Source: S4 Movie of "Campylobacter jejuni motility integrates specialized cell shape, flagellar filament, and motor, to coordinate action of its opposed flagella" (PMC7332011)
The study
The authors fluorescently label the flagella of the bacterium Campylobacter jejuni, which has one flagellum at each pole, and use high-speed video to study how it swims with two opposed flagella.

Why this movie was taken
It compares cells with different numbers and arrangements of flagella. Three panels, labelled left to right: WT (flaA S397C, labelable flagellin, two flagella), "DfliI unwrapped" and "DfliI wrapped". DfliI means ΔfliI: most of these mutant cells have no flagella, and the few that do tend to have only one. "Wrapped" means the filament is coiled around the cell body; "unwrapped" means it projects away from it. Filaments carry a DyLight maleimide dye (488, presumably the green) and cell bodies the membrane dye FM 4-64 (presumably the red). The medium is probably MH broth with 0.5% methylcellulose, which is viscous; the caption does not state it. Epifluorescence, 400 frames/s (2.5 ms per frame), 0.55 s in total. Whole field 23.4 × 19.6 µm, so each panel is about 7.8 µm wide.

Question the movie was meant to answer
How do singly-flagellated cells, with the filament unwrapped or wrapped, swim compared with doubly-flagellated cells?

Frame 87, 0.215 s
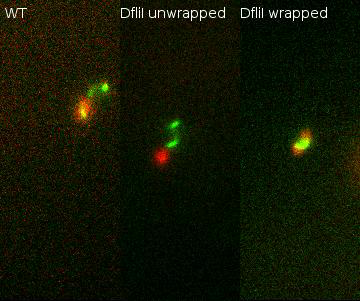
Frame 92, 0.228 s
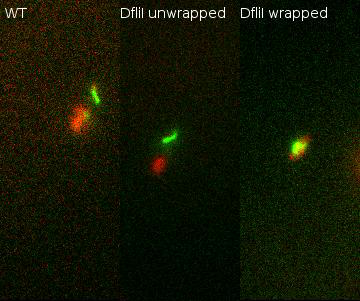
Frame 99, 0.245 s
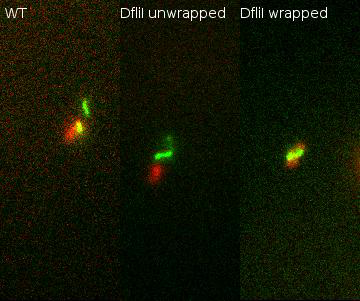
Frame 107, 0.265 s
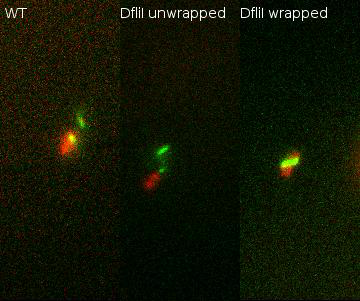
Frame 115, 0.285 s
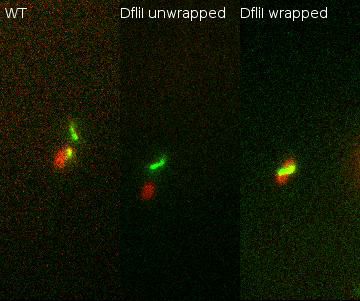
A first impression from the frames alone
Body-associated and trailing flagellin may be parts of one continuous helical wave, with the body band later becoming the trailing segment. Seen: when both are sharp (0.220 and 0.245 s), the body band lies about 1.2-1.3 µm ahead of the first trailing segment, close to the roughly 1.2 µm spacing of successive segments on the lone filament of the unwrapped mutant. The band over the body at 0.220 s and the trailing segment at 0.245 s lie within about 0.3 µm of each other in the medium, with the later one slightly rearward. The 0.245 s band and the 0.265 s trailing segment match in the same way. Inference: the body seems to slide out of a helix that continues past its rear pole. My notes treated the two signals as separate filaments with matched rates. Other readings are a leading filament long enough to wrap this short body and extend past the rear pole, a wrapped filament meshed in register with the trailing one, or a trailing helix overlapping the body in projection. One continuous helix would explain the equal rates and fixed phase offset without any coupling between motors. Positions come from contact sheets and are approximate, and the band dims at the rear flank (about 0.228 s) before the trailing segment sharpens.

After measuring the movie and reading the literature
Two flagella look like one travelling wave
Green bands on and behind one swimming Campylobacter cell turn at the same rate and resemble one corkscrew, but a weak gap and a phase step at the rear pole, filament lengths and a companion movie favour two separate flagella, as the source paper says.

Campylobacter jejuni carries one flagellum at each pole. The first reader asked whether green bands over the wild-type body and behind it are one helix that the body slides out of.

The decisive test, labelling the two filaments in different colours, cannot be done here, so for this cell the answer is inferred.

What is seen, in one cell: bands run rearward over the body and again behind it in every-frame kymographs. Both turn at about 51 Hz, and in frames 88-138 their phase difference does not drift over 6.4 turns. The reader's spacing is about right. But modulation drops about sixfold over half a micrometre at the rear pole, and the two wave trains miss by a quarter cycle (95% 0.21-0.30). The medium-coordinate match is split: one pair of frames disagrees with a single carried band, the other agrees.

Three comparisons favour two filaments. The one mutant cell with a single wrapped filament has no tail, while the one lone unwrapped filament reaches about as far back as the wild-type tail. The tail alone uses about 1.7 um of labelled filament, the published mean; adding the body part needs about 3.2 um, above all 31 plotted wild-type values, although the authors call those traces underestimates. And in S5, one reversing cell shows both filaments apart, then a chain that looks just as continuous. Its rates later differ (about 110 and 119 Hz) and phase slides about one cycle, but mostly as the cell dims in a 38-frame record.

The gap may be the unlabelled FlaB base that the paper marks in S2 Fig. That is untested, and the lone mutant tail showed little gap by my measure. Focus or helix radius could also change at the pole.

The paper already says wrapped and unwrapped filaments of one cell rotate at approximately the same rate to form a coherent, propagating wave. The appearance is therefore published, and the one-filament reading is not supported.

What remains is small: 2 of 3 measured cells (S4, S7) show near-equal rates with steps of 0.25 and 0.21 cycle. S7 drifts slowly and S5 slips. The single-flagellum cells peak at 35 and 107 Hz, so equal rates are not automatic, but these are different cells. Locking with slip is known in simulated bundles. Longer tracks of many cells would be needed to tell coupling from similar motor speeds.

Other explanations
1. One leading filament wraps the body and extends past the rear pole (8%). For: equal rates, fixed phase over 6.4 turns, frames 99-107 match, electron-microscope lengths up to about 3.8 um. Against: gap and step, labelled length, no tail in the single wrapped mutant (n=1).

2. Trailing helix overlaps the body in projection (2%). Against: body bands span most of the body and are as strongly modulated as the tail (about 7.0 vs 7.2), with a weak zone between.

3. Two filaments coupled so that they lock: a sub-case of the best explanation, about 20%. For: no slip over 6.4 turns in S4, similar steps in S4 and S7 (0.25, 0.21); the two single-flagellum cells turn at very different rates, 35 Hz unwrapped and about 107 Hz wrapped, so equal rates are not automatic. Against: S7 drifts about 0.2 cycle (about 1 cycle/s), S5 slips; S4 phase wanders outside frames 88-142. Coupling itself is untested.

4. Display or repeated-frame artefact: rejected; no repeats evident, smooth tracks.

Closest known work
PMC7332011 (opened, source): same rate and a coherent wave from two filaments; this is the nearest result. Left over: the measured phase step, lock and slip.

PMC6158295 (opened in passages), Helicobacter suis: extended plus wrapped bundles at opposite poles, modelled with equal torques; no phase relation in the passages read. Different species, bundles, phase contrast.

PMC3747275 (opened in passages): simulated helices in one bundle lock with a lag, slip, then drift as torque mismatch grows; not opposite-pole wrapped and trailing filaments.

PMC5711944 (not opened; abstract only): a polar bundle of Pseudomonas putida coils round the body, one pole only.

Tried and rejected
Axial intensity failed on S5 (weak tail peak and inconsistent steps of 0.29, 0.34 and -0.12 cycle in different windows); a transverse-centroid signal was used instead and checked on S4 and S7. Out-of-focus S4 frames were excluded from the phase-step fit (88-143 kept). Matching bands in medium coordinates gave a split result. The 107 Hz peak of the wrapped mutant could be rotation or a second harmonic; not resolved. S8 was viewed but not measured (crowded, few clearly wrapped).

